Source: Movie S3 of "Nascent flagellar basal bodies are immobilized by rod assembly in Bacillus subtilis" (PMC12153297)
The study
The authors use live fluorescence microscopy of tagged basal body proteins to ask how B. subtilis, a rod-shaped bacterium with many flagella along its body, positions its flagella, and how these structures behave over time in wild-type and mutant cells.

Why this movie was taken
It is the green channel of a two-colour recording, also supplied as a merge and as the other channel alone. The cells (strain DB1413) lack flagellar rod genes and carry two tagged proteins: FliF-mNeonGreen, the transmembrane baseplate protein of the basal body (green, shown here), and FliM-HaloTag, a protein of the cytoplasmic C-ring (not shown here). Cells lie on an agarose pad and are imaged by TIRF, which lights only the plane nearest the coverslip. Single panel; one image every 250 ms for 1 min (241 frames). Scale bar 2 µm. The white arrow was added by the authors to point out one basal body.

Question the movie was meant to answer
How do FliF-labelled puncta behave over one minute, in position and brightness, and do all of them behave alike?

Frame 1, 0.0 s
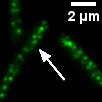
Three rod-shaped *B. subtilis* cells are building the membrane-embedded bases of flagella, and FliF-mNeonGreen marks them as separate puncta along the cell bodies. FliF subunits assemble in the plasma membrane into a ring, the baseplate. In other work, this ring houses the export apparatus and carries the cytoplasmic C-ring, which contains FliM. Normally a rod then grows outward through the thick peptidoglycan wall and joins the hook and filament. These cells lack rod genes, so assembly should stop before the wall is crossed, leaving basal bodies without that tether. The movie asks whether such bases drift in the membrane or hold still, and whether all do the same.

At this moment each cell carries many FliF puncta, scattered along its length rather than gathered at one pole, so baseplates form and spread without a rod. The puncta differ in brightness: the brightest, near the ends of two cells, could be neighbouring bases too close to resolve or sites with more FliF, though depth in the TIRF field also affects intensity. The fainter haze between them is probably unassembled or fast-moving FliF plus out-of-focus signal. The arrow points to the lower punctum of a pair beneath the middle cell's upper end; it is now about as bright as its upper partner, 0.4 µm away. One frame cannot show mobility.

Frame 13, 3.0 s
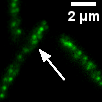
Most FliF baseplates hold their places over these three seconds, even though they have no rod through the wall. In the middle cell, the chain of puncta toward its lower end and the bright one near its upper end keep their spacing. All shift together by a few hundredths of a micrometre, which is stage or cell drift. A freely diffusing membrane complex (about 0.01 µm²/s, a rough guess) would wander some 0.3 µm in this time and scramble that pattern. So something other than the rod probably restrains these bases, perhaps contact with the wall or with cytoplasmic partners, or they simply diffuse very slowly.

Not every signal is equally steady. In the right-hand cell, the fainter FliF between the lasting puncta changes shape from moment to moment, and in the upper-left cell one weak punctum fades. Mobile or partly assembled FliF could do this, but so could noise in dim signal. The arrowed base dims by some 10% and partly recovers while keeping its place, too little to interpret yet.

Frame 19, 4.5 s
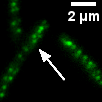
The FliF baseplates keep their arrangement for another second and a half, which adds to the evidence that most are restrained without a rod. In the middle cell, the paired puncta below the upper end and the chain toward the lower end keep their spacing, while all three cells shift together by less than 0.1 µm, as in drift. If neighbours moved relative to each other by only about 0.05 µm, the resolved bases diffuse at roughly 0.001 µm²/s or less, a rough estimate over a short time.

In the right-hand cell, the elongated FliF patch near the visible end looks more compact now, and the cluster farther along changes outline. Both shapes fluctuate from frame to frame, so unresolved bases or mobile FliF remain possible, but neither assembly nor loss is shown.

The marked base, the lower punctum of that pair, is back to its starting brightness and so far stays put.

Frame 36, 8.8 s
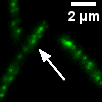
The marked FliF base in the middle cell now behaves differently from its neighbours: between about 5 and 8 s it brightens by roughly 30% relative to them and its centre steps about 0.07 µm, largely across the cell, to a new position it still holds at 8.8 s. Neighbouring puncta less than half a micrometre away do not make this step, so drift, defocus or a tilt of the cell does not explain it. A second, mobile base may have come to rest beside a resident one, too close to resolve; a single base that shifted and gained FliF is also possible, though a ring would probably not grow that fast. No incoming punctum is seen.

Most other baseplates are still held in place. In the right-hand cell, the four main foci behind the bright patch keep their order and spacing, and so does the chain toward the middle cell's lower end. Neighbours that stay within about 0.05 to 0.1 µm of each other over 4 s would diffuse at only some 10⁻⁴ to 10⁻³ µm²/s, a rough bound.

By 8.8 s the upper member of the marked pair looks dimmer and merges with it, and a few lower puncta look weaker. Noise or a slight focus change could explain this as readily as loss of FliF.

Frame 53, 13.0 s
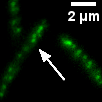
The FliF baseplates keep their arrangement for another four seconds, so the restraint now holds to 13 s. All three cells move together by about 0.05 µm, as in drift, and in the right-hand cell the four foci behind the bright patch follow that shift with their spacing unchanged to within about 0.05 µm. The marked base in the middle cell also moves only with its cell, so after its step it has come to rest again.

Its upper neighbour is distinct again, about 0.4 µm away, so the merging noted at 8.8 s was a passing fluctuation rather than loss of FliF. An assembled ring would probably not come apart and re-form in seconds; noise, or mobile FliF passing between the two bases, fits better.

Puncta in the lower part of the middle cell look weaker but remain in place. Sharpness falls in all three cells around 11 to 13 s, so a slight focus change explains this more simply than disassembly. Apart from the marked base's earlier step, no base has clearly moved on its own.

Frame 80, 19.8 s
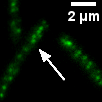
Most FliF baseplates stay where they were for nearly seven more seconds, so whatever restrains them without a rod still holds at about 20 s. In the middle cell, the marked base, the isolated punctum below it and the chain toward the lower end share a drift of about 0.05 µm and keep their spacing to within roughly that distance. Over this interval, that implies diffusion of only about 10⁻⁴ µm²/s or less, a rough estimate. Slow confinement by the wall or by a cytoplasmic partner remains a guess.

The two lowest puncta of the middle cell are sharp again, in the same places. Their weakness at 13.0 s was therefore a passing focus or noise effect rather than disassembly or lasting bleaching.

In the right-hand cell, some foci alternate between a single blob and a close pair about 0.2 µm apart. They probably contain neighbouring bases near the resolution limit; the flicker does not show that bases split or move. The marked base keeps both its new position and its higher brightness, so the change at 5 to 8 s was lasting rather than a flicker.

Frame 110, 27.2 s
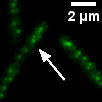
The FliF baseplates remain held in place to about 27 s, with no base clearly leaving its site. The foci of the right-hand cell and the isolated and lower puncta of the middle cell share a small drift and keep their spacing to within about 0.05 to 0.1 µm. The marked base stays with its cell to within the same uncertainty. This does not yet separate very slow diffusion from true confinement, because diffusion at 10⁻⁴ µm²/s would carry a base only about 0.1 µm in 27 s (a rough estimate).

Puncta in all three cells became softer and weaker near 23.5 s, then sharpened about a second later at the same sites. Such shared, reversible dimming fits a brief focus change better than rings losing and regaining FliF. The middle cell's lower puncta look weak again but remain in place. The fluctuating pairs in the right-hand cell still look like unresolved neighbours, with no lasting assembly or loss.

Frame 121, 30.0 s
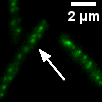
The FliF baseplates show no new behaviour up to 30 s, halfway through the recording: without a rod through the wall, they still keep their sites. In all three cells the puncta shift together by about 0.06 µm, as in drift, and neighbours keep their order and spacing. The marked base in the middle cell departs from this shared shift by no more than about 0.05 µm, which is close to the localization error, so it has not clearly moved again since its step at 5 to 8 s.

In the right-hand cell, the small focus between the two broader ones dims at about 29.5 s and is back at the same site half a second later. FliF probably remains there throughout, since a ring is unlikely to disassemble and rebuild that fast; noise or a slight focus change fits better. The broader foci still change outline between one blob and two, as unresolved neighbouring bases might. What holds the bases is still not shown.

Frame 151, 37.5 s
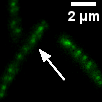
The FliF baseplates stay at their sites for another 7.5 s, so most remain restrained without a rod to about 37 s. The isolated punctum of the middle cell, the chain below it and the four foci of the right-hand cell end within about 0.05 µm of where they were, with almost no shared drift this time. The marked base also keeps its place beside its cell-mates.

Its FliF signal is weaker and less compact by 37.5 s, and its upper neighbour has faded into the haze. Both have dimmed and recovered before, so noise or focus remains likelier than ring loss, although gradual bleaching could contribute. The isolated punctum, by contrast, weakens near 32 s and is bright again at the end, in the same place.

In the right-hand cell, a weak FliF spot just behind the bright patch is clearer now. It has been at this site since the start, varying only in contrast, so it is probably a dim, stationary base rather than passing FliF or new assembly.

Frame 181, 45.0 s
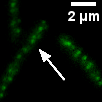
The FliF baseplates still hold their sites at 45 s, so most stay restrained without a rod for three-quarters of the recording. In the middle cell, the marked base, the isolated punctum and the two lowest puncta end within about 0.05 µm of where they were, as do the main foci of the right-hand cell.

The marked base's upper neighbour is distinct again, about 0.4 µm away, so its fading at 37.5 s was not ring loss. Near 40 s, puncta in all three cells soften and then recover from about 41 s at the same sites, which again fits a brief focus change.

The upper punctum of the middle cell's lower chain is now diffuse while the one below it stays clear; dim signal, or mobile FliF around it, could explain that. The weak spot behind the right-hand cell's bright patch blurs again by 45 s without shifting, as a dim, stationary base would near the noise.

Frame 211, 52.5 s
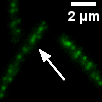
The FliF baseplates still keep their sites at 52.5 s, with no base escaping along the membrane. The main foci of the right-hand cell, and the isolated and lower puncta of the middle cell, end within about 0.05 µm of where they were. The marked base also stays put, though its signal again runs together with its upper neighbour's, as it did at 8.8 s.

The weak FliF spot behind the right-hand cell's bright patch is distinct again at 52.5 s, at the same site as before. This fits a dim, stationary base, perhaps one with less FliF or one lying deeper in the TIRF field.

The upper punctum of the middle cell's lower chain, diffuse at 45.0 s, is compact again in place, so it was not lost. The isolated punctum weakens near 50 s, as sharpness dips in all cells, and recovers. Bases thus differ in apparent brightness and steadiness, and the marked one is the only base so far to have shifted and brightened on its own; what restrains the others remains unseen.

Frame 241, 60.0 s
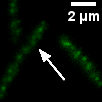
The marked base abruptly loses about a third of its FliF signal between about 53.3 and 54.3 s, probably because a mobile base leaves the site. The signal that remains is centred about 0.09 µm back, largely across the cell, where the punctum sat at 0.0 s, and relative to its neighbours it is as bright as it was then. That fits one mobile base departing and one resident staying. The neighbours, 0.4 µm away, lose far less over the same second, so bleaching, defocus or tilt does not explain the step, although a shift of this base alone out of the TIRF field remains possible. No punctum is seen moving away, so its path is unknown. From about 57.5 s the remaining punctum is hard to pick out of the haze in single frames as all three cells dim and soften.

The other FliF baseplates that can be followed end the minute at their own sites. The upper-end and isolated puncta of the middle cell, and the main foci of the right-hand cell, stay within about 0.1 µm. Over 60 s that implies diffusion of only about 10⁻⁵ to 10⁻⁴ µm²/s, a rough figure, so restraint without a rod is likely, though its cause stays unseen.

The weak spot behind the right-hand cell's bright patch is faint at the end but still at its site.

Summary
*B. subtilis* builds flagellar bases in its membrane, beginning with the FliF baseplate. In other work, this carries the FliM-containing C-ring and then a rod that crosses the wall. These cells lack rod genes, yet at 0.0 s FliF-mNeonGreen already forms many puncta along three cells.

Most resolvable bases kept their order and spacing. The middle cell's isolated punctum and the right-hand cell's main foci stayed within about 0.05 µm of their sites for 60 s after shared drift. Something other than the rod probably limits their movement. In other work on cells with rods, most C-ring foci were also static over seconds (PMC4627819).

Brightness varied more. Puncta softened together and recovered several times (near 11, 23, 32, 40 and 50 s), as brief defocus would produce, and all were weaker by 60 s, probably largely through bleaching.

The marked base differed. Between about 5 and 8 s it gained roughly 30% in brightness relative to its neighbours and its centre stepped about 0.07 µm, mostly across the cell. It held there, creeping perhaps 0.03 µm farther, until 53.3–54.3 s, when about a third of its FliF signal vanished and the remaining punctum was again centred where it began.

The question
Most FliF puncta are nearly stationary: the frames at 0.0, 27.2 and 60.0 s show the same arrangement in the middle and right-hand cells. Their brightness fluctuates with focus and declines overall, without clear assembly or disassembly.

They do not all behave alike. The marked site alone changes both position and brightness, at 5–8 s and again at 53.3–54.3 s, while puncta 0.4 µm away do neither. In the companion FliM recording the same site also brightens and later dims at about these times, so a whole base probably moved rather than FliF alone. The simplest reading is that a mobile base rested beside a resident one for about 45 s and then left. The two were never resolved and no track was seen arriving or leaving, so this is an inference. One minute and three cells cannot separate confinement from very slow diffusion, and this channel cannot say whether mobility depends on FliM.

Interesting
1. Neighbouring puncta, side by side or in line, mostly lie 0.3–0.7 µm apart (median about 0.4 µm at 0–8 s). Spacing may be set before rod assembly, but this is close to the resolution limit, so closer pairs would be missed. Confidence is low; compare spacing with random placement, with and without FlhF and FlhG, regulators of flagellar patterning in other work (PMC12826062).

2. The right-hand cell's patch near its end stays brighter than other foci and becomes less intense and less compact by 60.0 s. It could be several close bases or a store of FliF. Confidence that it is more than one ring is moderate; super-resolution imaging or counting bleaching steps would test this.

3. The marked site ends the minute as bright, relative to its neighbours, as it began, and at its first position. That is what a visit by a second base would leave behind; one base shifting and changing depth in the TIRF field could mimic it. Confidence in a departing base is moderate; faster, focus-locked two-colour tracking should catch the arrival and departure, and fixed cells would control for bleaching and focus.

